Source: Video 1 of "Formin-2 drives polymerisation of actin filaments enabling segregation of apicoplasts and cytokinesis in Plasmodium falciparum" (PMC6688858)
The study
The authors express a fluorescent actin-binding chromobody in the malaria parasite Plasmodium falciparum to see filamentous actin (F-actin) in living parasites across the asexual blood cycle and in gametocytes. They then test how drugs and conditional gene deletions affect it, with parallel work in Toxoplasma gondii.

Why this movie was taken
It is part of the basic description of the chromobody, here in ring stages, the young form found inside a human red blood cell after invasion (0–8 h in the paper). Green is CB-EME, the actin chromobody fused to emerald, a reporter for F-actin. No drug or gene deletion is stated; the exact parent strain is not given. Two rows, apparently two separate examples: green channel on the left, brightfield of the same field on the right. The printed clock runs from 0 to 60 s; the methods give 1 s intervals for such live imaging. Scale bar 5 µm.

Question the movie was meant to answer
Where is the chromobody signal in living ring-stage parasites, and do the signal and the parasite's outline stay the same or alter over about a minute?

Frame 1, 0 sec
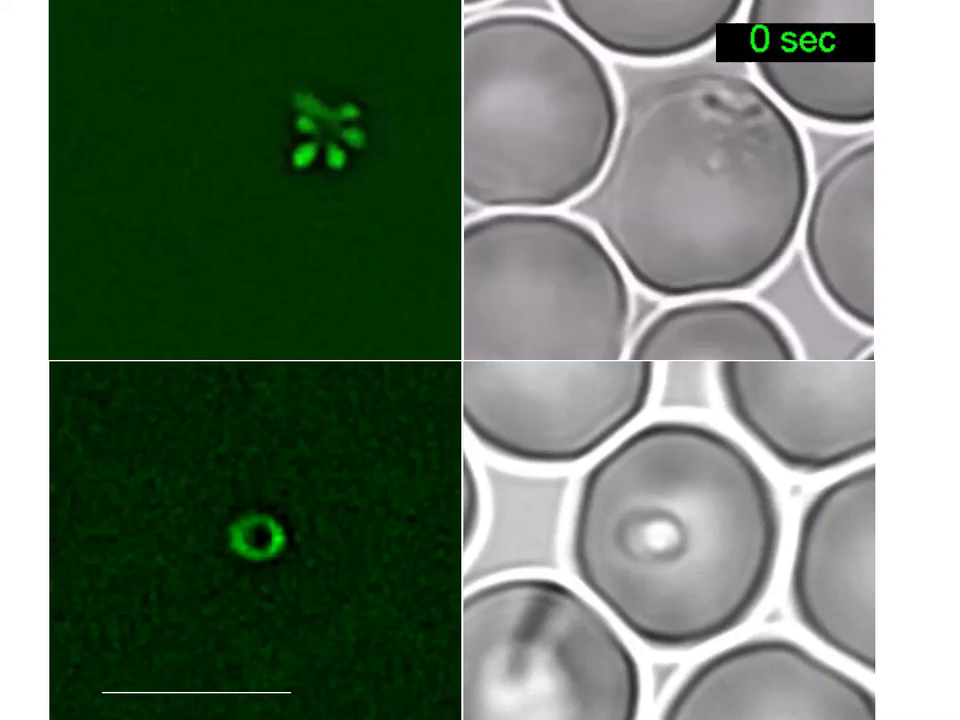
Each infected red cell houses a young ring-stage *Plasmodium falciparum*, living inside a parasitophorous vacuole surrounded by haemoglobin. From other work, the parasite dismantles the stiff inner membrane complex soon after entry (PMC10653860) and becomes a pliable cell that can take an amoeboid shape with motile limbs joined to one central section (PMC12116788). Its actin usually forms short, unstable filaments (PMC3188518), with formins among the factors that promote assembly (PMC3302767). The parasite makes the chromobody itself, so the signal reports parasite actin, not the host's spectrin-actin skeleton. Unbound chromobody also contributes a cytosolic background, so brightness alone does not prove filaments. The movie asks whether this signal and the parasite's outline hold or remodel within a minute.

The two parasites start in different shapes. The upper one appears amoeboid, with several chromobody-rich lobes, roughly 2 µm across in all, radiating from a dimmer centre near the host cell's edge, where brightfield shows an irregular textured patch. Thin bridges probably join the lobes into one parasite, though several parasites in one host cell cannot be excluded yet. The lower parasite is a compact ring about 1.5 µm wide; its uneven rim encloses a chromobody-poor centre. The whole ring sits about 0.5 µm to one side of the parasite's brightfield outline, so the two channels are probably misaligned; allowing for that, the poor centre falls near a bright brightfield spot and may be a thinned region or a cavity. No individual filaments are resolved, and one frame cannot show dynamics.

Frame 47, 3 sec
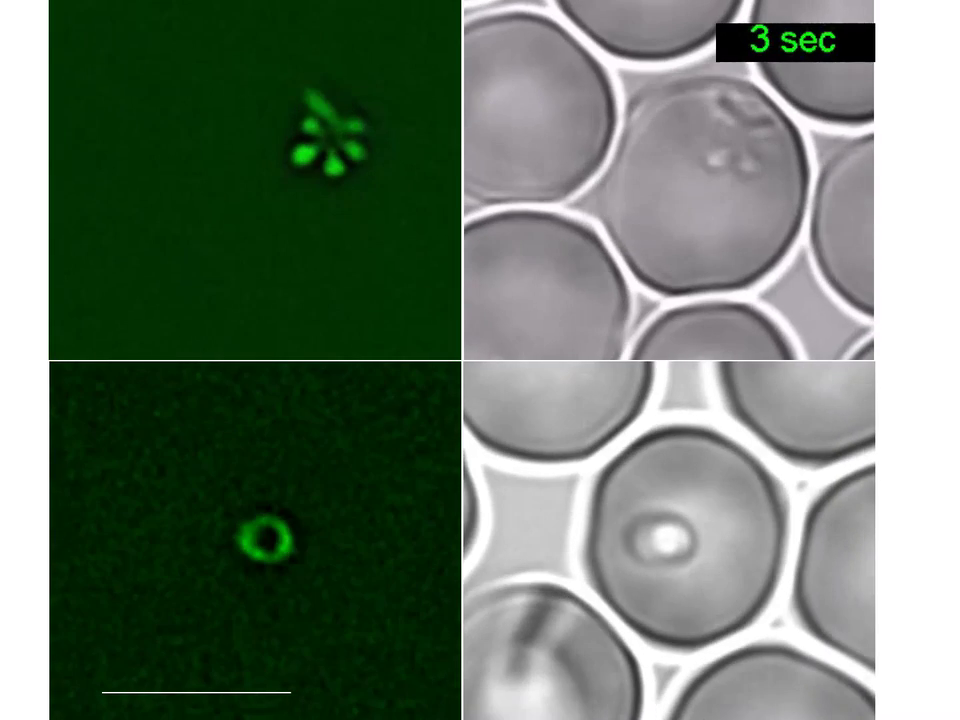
The amoeboid ring turns as a unit within its first three seconds. All six branches swing clockwise by about 11–17° around the dim centre and keep their order, while the host cell's outline barely moves or turns. The limb nearest the host edge turns with the rest and sharpens from a broad, faint band into a straighter arm about 1 µm long. A shared turn about one centre favours one branched parasite over several separate ones, as expected if the limbs join a central section.

Two chromobody-rich lobes now coincide with refractile spots in brightfield, so they may be thicker pockets of cytoplasm. Some of their brightness could therefore be unbound chromobody rather than concentrated F-actin. Passive rocking inside the host could turn the parasite, and so could cortical actin forces; a slight tilt that brings the arm into focus may explain its sharpening.

The compact parasite keeps its ring and chromobody-poor centre. It shifts along with its red cell, so this is drift rather than migration, and its rim changes only slightly.

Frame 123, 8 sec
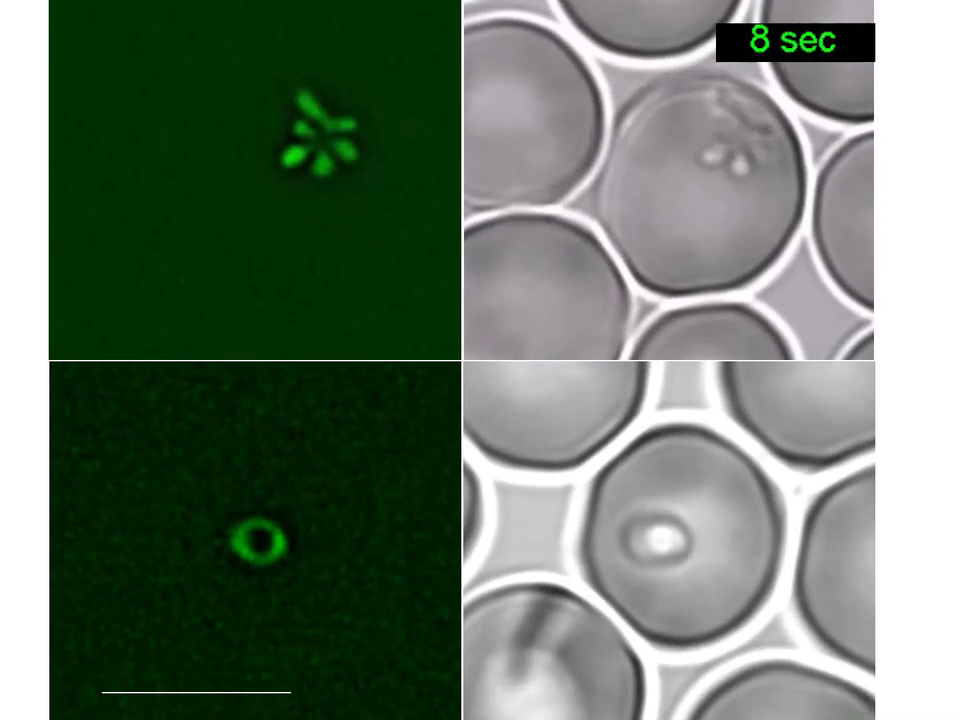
The amoeboid parasite keeps its basic architecture over these five seconds: one arm and about five chromobody-rich lobes around a dim centre. Its branches flex rather than form or disappear, and the body shows no net turn. The arm fades and tapers midway, then returns as a distinct club, while the neighbouring lobe extends into a short bar toward the centre. The refractile spots and the textured patch in brightfield also change contrast, so tilting or focus probably explains part of this fading; it is not evidence that F-actin disassembled and reformed. The persistent lobes suggest a stable cell layout, perhaps cytoplasm squeezed between organelles or cavities, with a pliable surface around it. All branches share a displacement of about a quarter of a micrometre, whereas the red cell moves only about 0.06 µm the same way. The parasite therefore shifts within its host, and rocking or passive jostling could do this as well as active movement.

The compact parasite varies between a rounder and a slightly pointed rim without lasting change. Its chromobody-poor centre stays open, so this shape is stable so far, although molecular turnover within the rim could go unseen.

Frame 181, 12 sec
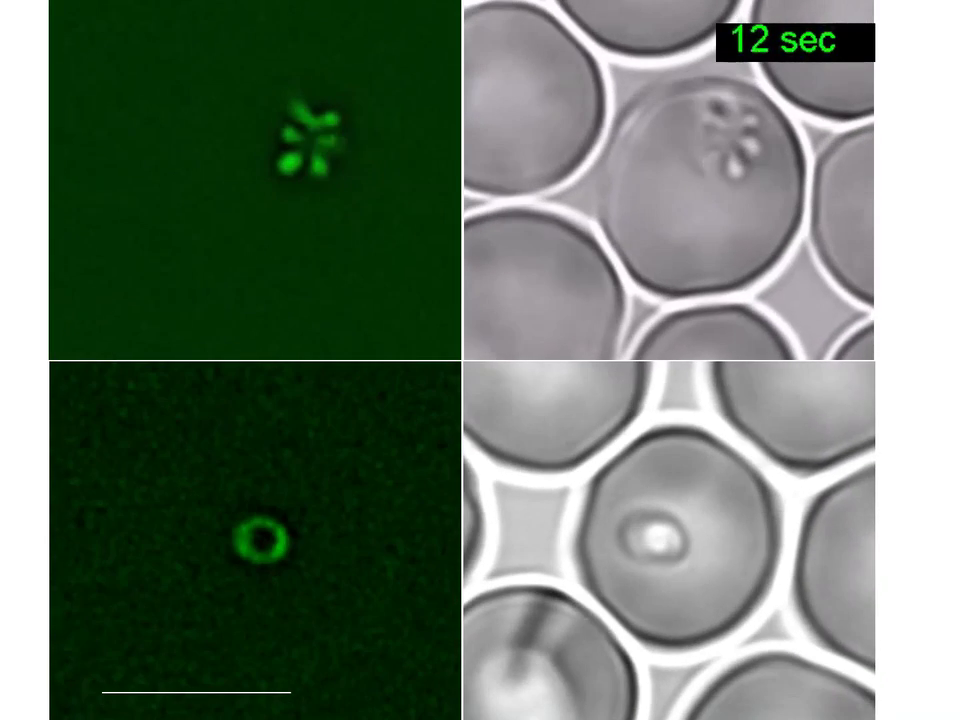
The amoeboid parasite draws into a narrower rosette and starts to swing back. From about 9 s its five lobes turn counterclockwise by roughly 12–19°, reversing the opening clockwise turn, and the branches lie about 14% closer to the centre by 12 s. The host outline does not turn with it. The arm thins over about three seconds to a short, faint stub. The limb on the side away from the brightest lobe dims and breaks into weak patches, while the neighbouring limb moves inward by roughly a quarter to half a micrometre. Retraction by cortical actin is possible, but limbs bending out of the focal plane would also look shorter and dimmer.

In brightfield, the refractile spot at the brightest lobe weakens while its neighbour's persists, and the textured patch resolves into radiating lobes like those in the chromobody channel. This supports the lobes being real cytoplasmic branches, and also points to a change in tilt or focus. Lost chromobody signal therefore cannot be read as F-actin disassembly.

The compact parasite only becomes slightly rounder, within its earlier fluctuations, and keeps its open centre.

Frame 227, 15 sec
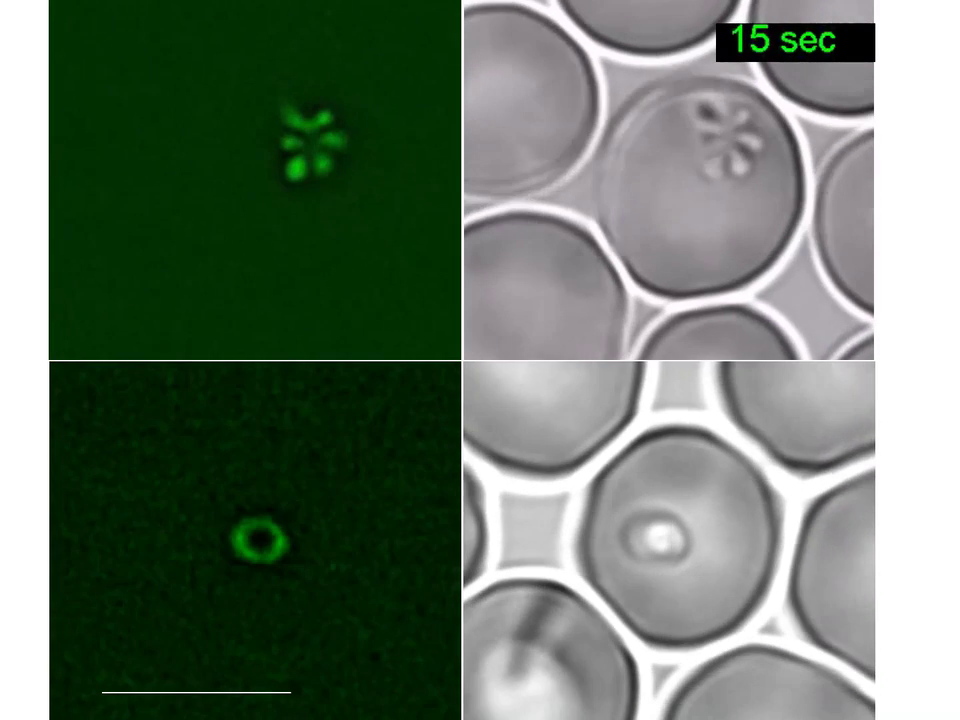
The amoeboid parasite keeps swinging counterclockwise. All six branches turn by about 10–21° around their shared centre over three seconds and keep their order, while the red cell does not turn, so the parasite swivels as one unit inside its host. Its rosette stays drawn in, but the limb that had broken into weak patches returns over about three seconds as a distinct lobe in its old place between its neighbours. That favours the limb having bent or tilted out of focus over loss and regrowth, although rapid F-actin turnover inside it cannot be excluded. In brightfield the radiating lobes stay sharp and match the chromobody pattern.

The lobes shift by about 0.1–0.25 µm during the turn, and the limb nearest the host edge blurs and joins its neighbour in a shallow V. Passive rocking or uneven cortical forces could both cause this.

The compact parasite's rim becomes slightly more angular, within its earlier fluctuations, and its centre stays open.

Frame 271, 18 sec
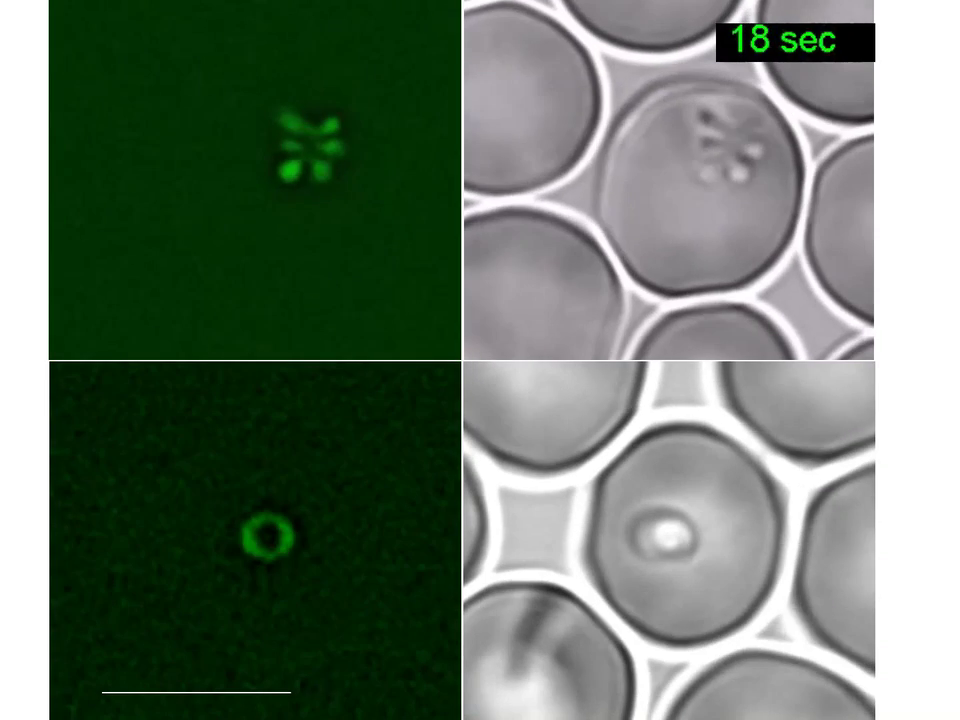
The amoeboid parasite ends its counterclockwise swing at about 15–16 s and begins to turn back clockwise, by about 8° so far, with the same branches in the same order. Its layout now looks stable across several rounds of bending. The limb nearest the host edge stays blurred at first, then brightens again within about the last second, lying flatter than before. The neighbouring side limb narrows to a thin bar pointing at the dim centre. The lobes also shift roughly 0.1–0.25 µm, on average toward the host interior, while the host outline barely moves. That fits a slight swivel plus displacement within the red cell. Brightfield contrast changes again, with some lobes turning into refractile spots, so tilting probably accounts for much of the sharpening and thinning; cortical actin forces remain possible but untested.

The compact parasite becomes slightly rounder, its centre open, and moves with its red cell. The whole chromobody ring still lies about 0.4 µm to the same side of the brightfield outline, as it has since the start, so this offset is probably a fixed misalignment of the channels rather than a biological displacement.

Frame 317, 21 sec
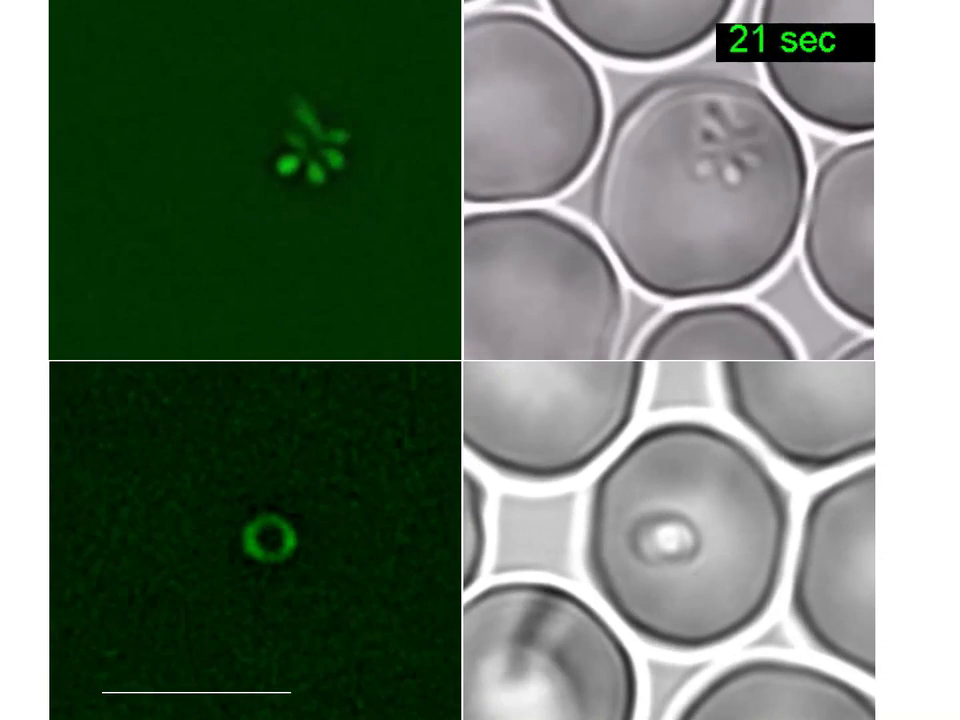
The amoeboid parasite now swivels more clearly as one unit, still carrying its arm and five chromobody-rich lobes. Over about three seconds all six branches turn clockwise by roughly 10-30° around the dim centre, keeping their order, and the brightfield lobes turn with them. The host outline does not turn, so the parasite rotates inside its red cell, strengthening the earlier swivel reading. A rough estimate for a body this size in haemoglobin-rich cytosol puts passive thermal rotation in the same range, so no actin-driven torque is needed, though one is not excluded.

The unequal angles show that the branches also flex. The arm first fades to a thin streak, then reappears longer, about 1.1 µm, and joined toward the centre. Cortical actin could extend it, but an arm tilting into the focal plane would look the same.

The compact parasite keeps its closed rim and open centre, moving only slightly along with its host.

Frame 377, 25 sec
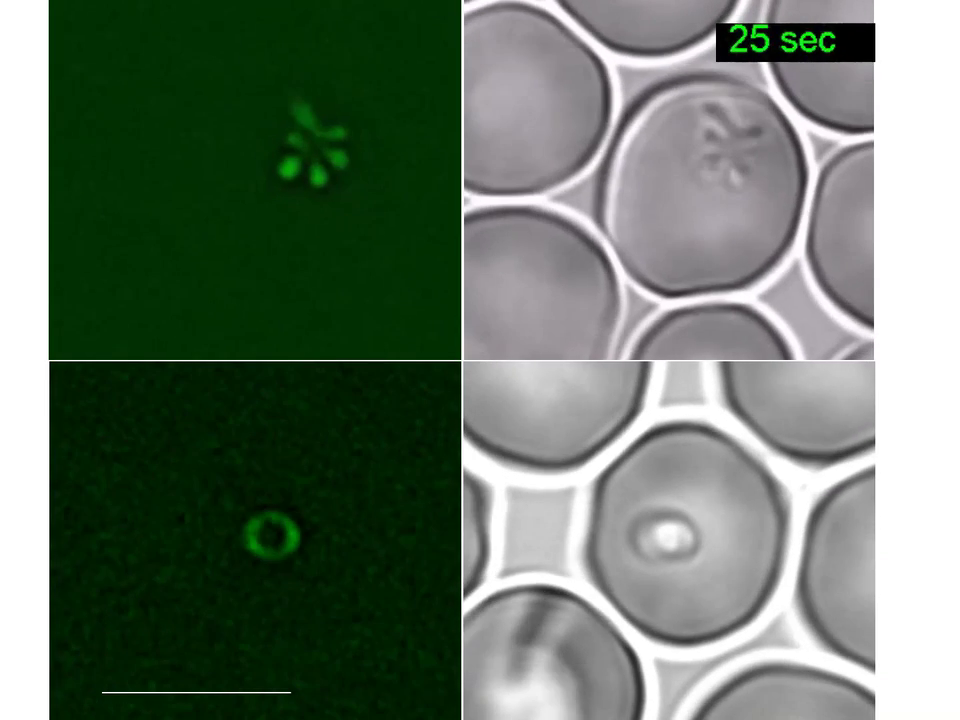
The amoeboid parasite crests its clockwise swing at about 22 s and then rocks back, counterclockwise by roughly 9° by the end of the interval, while its arm and branches keep flexing. Its six branches hold their order. Turning back this soon makes the earlier turn look like back-and-forth rocking rather than sustained actin-driven rotation. The arm goes from a long streak to a shorter, broader club on a narrow neck, and the limb beside it forms a bar pointing into the same junction. Thin chromobody-containing links are now clearer at the dim centre, strengthening the view that this is one branched parasite.

The two refractile brightfield spots fade in turn, the one at the brightest lobe first, yet both matching chromobody lobes persist. Refractility therefore depends strongly on focus or tilt and is weak evidence for the thicker cytoplasmic pockets suggested earlier. Cortical actin could still be bending the branches, but tilting would also shorten the arm.

The compact parasite becomes slightly more oval, within its earlier fluctuations, and its chromobody-poor centre stays open.

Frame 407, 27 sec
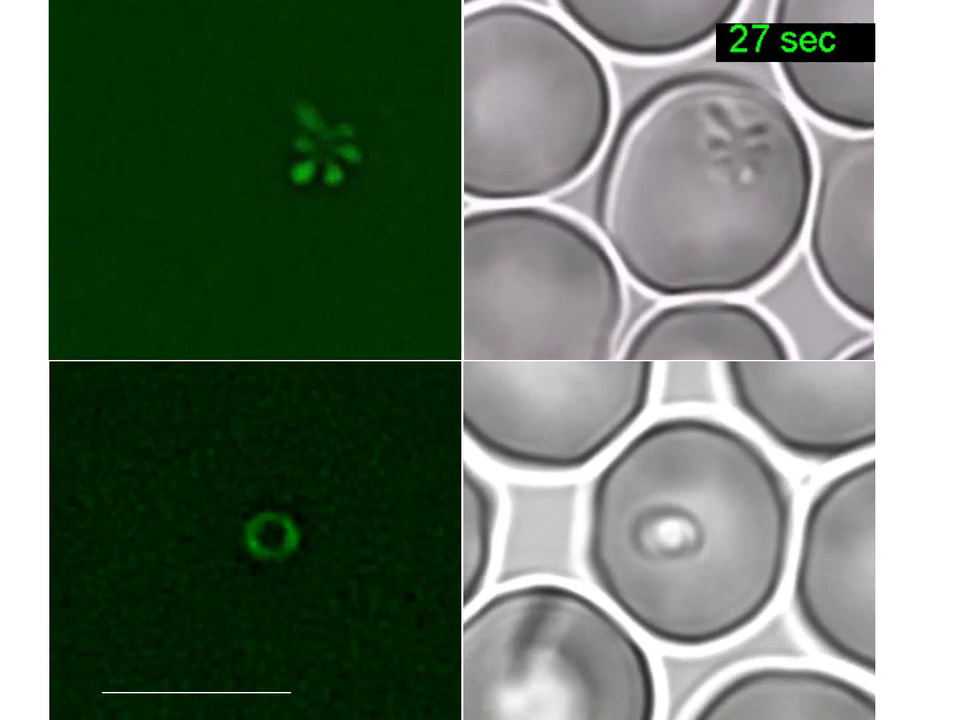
The amoeboid parasite keeps rocking back. Over about two seconds its six branches turn counterclockwise by roughly 10° around the dim centre, keeping their order, while the host outline does not turn with them. Together with the few seconds before, this undoes more than half of the earlier clockwise swing, as expected if the parasite rocks passively in its host, and argues against sustained actin-driven rotation. The branches also shift about 0.2–0.3 µm in a shared direction, and the red cell's own drift accounts for only part of that.

Individual limbs still bend: the arm broadens into a tapered club, the side limb next to it shrinks to a faint spot, and the following lobe becomes a bar aimed at the centre. The brightfield lobes also become sharper, so tilt or focus could explain much of this; loss of F-actin from the faint limb cannot be inferred.

The compact parasite becomes slightly rounder again, with its rim closed and centre open. Its recurring, reversible changes point to a stable ring shape.

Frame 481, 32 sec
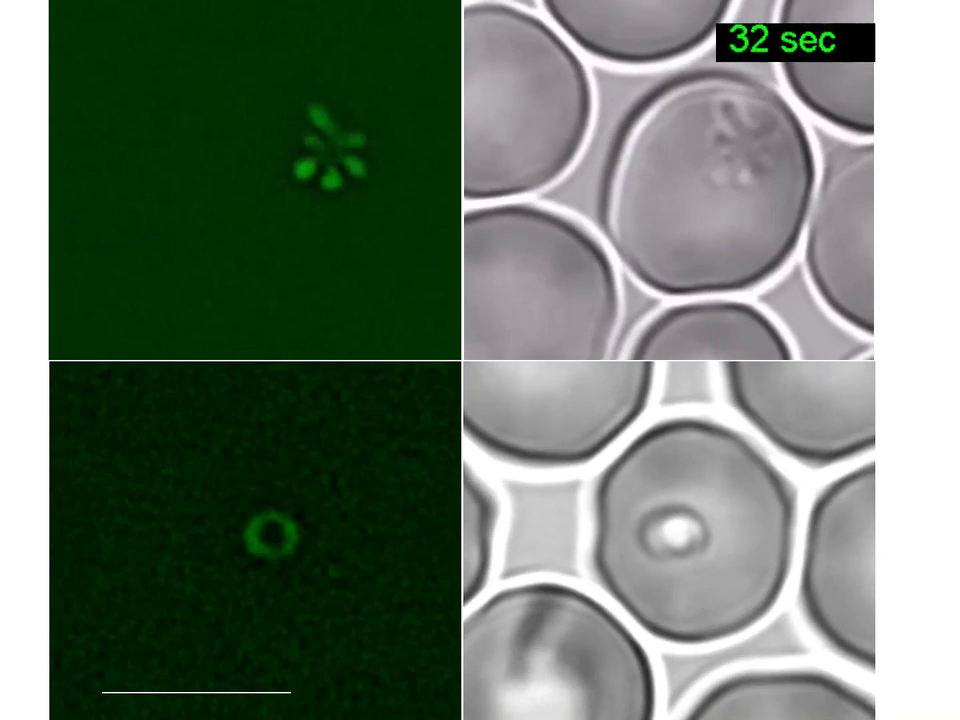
The amoeboid parasite swings clockwise again, the fourth reversal since the movie began. Over five seconds its arm and five chromobody-rich lobes turn by roughly 10–20° around the dim centre, about half of it in the last second, keeping their order, while the host outline does not turn. Repeated reversal is what passive rocking of a body loosely held in its host should produce; intermittent, undirected actin forces could do the same, but sustained torque is now unlikely. The parasite also shifts by about 0.17 µm, of which drift of the red cell explains only about a third.

The side limb that had shrunk to a faint spot is again a distinct club in its old place, so it had not been lost. The arm narrows and keeps a thin link to the centre. In brightfield, the dark radiating lobes lose contrast while two lobes are refractile, so tilt or focus probably contributes to these changes.

The compact parasite keeps its closed rim and chromobody-poor centre, with no lasting change in shape. Its host's flank, rounded until now, straightens slightly.

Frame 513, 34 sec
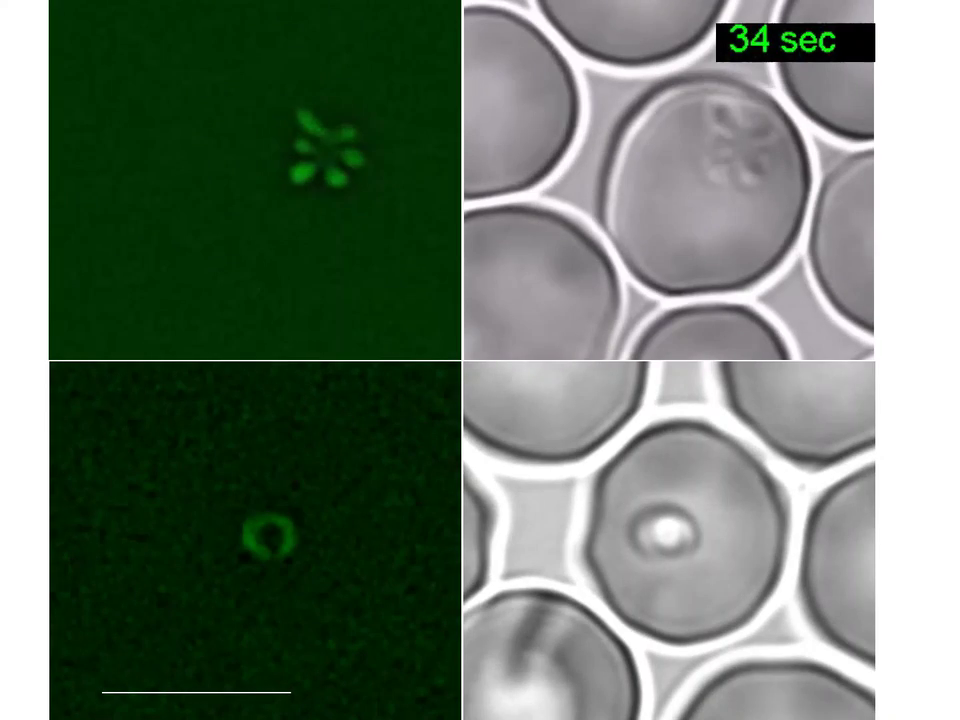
The amoeboid parasite rocks back counterclockwise, its fifth reversal. Over about two seconds, with much of the turn in the last one, its arm and five chromobody-rich lobes swing by very roughly 10–20° around the dim centre and keep their order, while the host outline does not turn with them. This adds to the case for undirected rocking, whether thermal or from fluctuating cortical forces. The side limb beside the arm rounds up, and the facing limb across the arm's base shrinks. The refractile spots stay weak in brightfield, so tilt or focus could explain both changes without F-actin loss.

The compact parasite's rim weakens on one side in the latest frame, leaving it almost C-shaped. The gap falls in the sector that is usually the faintest and the brightfield outline is unchanged, so this is probably weak signal or slight tilt rather than a real opening unless it persists. The ring's offset from the brightfield outline returns to its usual 0.4 µm from a smaller value as the host drifts, so a delay between channel exposures probably adds a little to their fixed misalignment. Its host's flank has started to dip inward slightly.

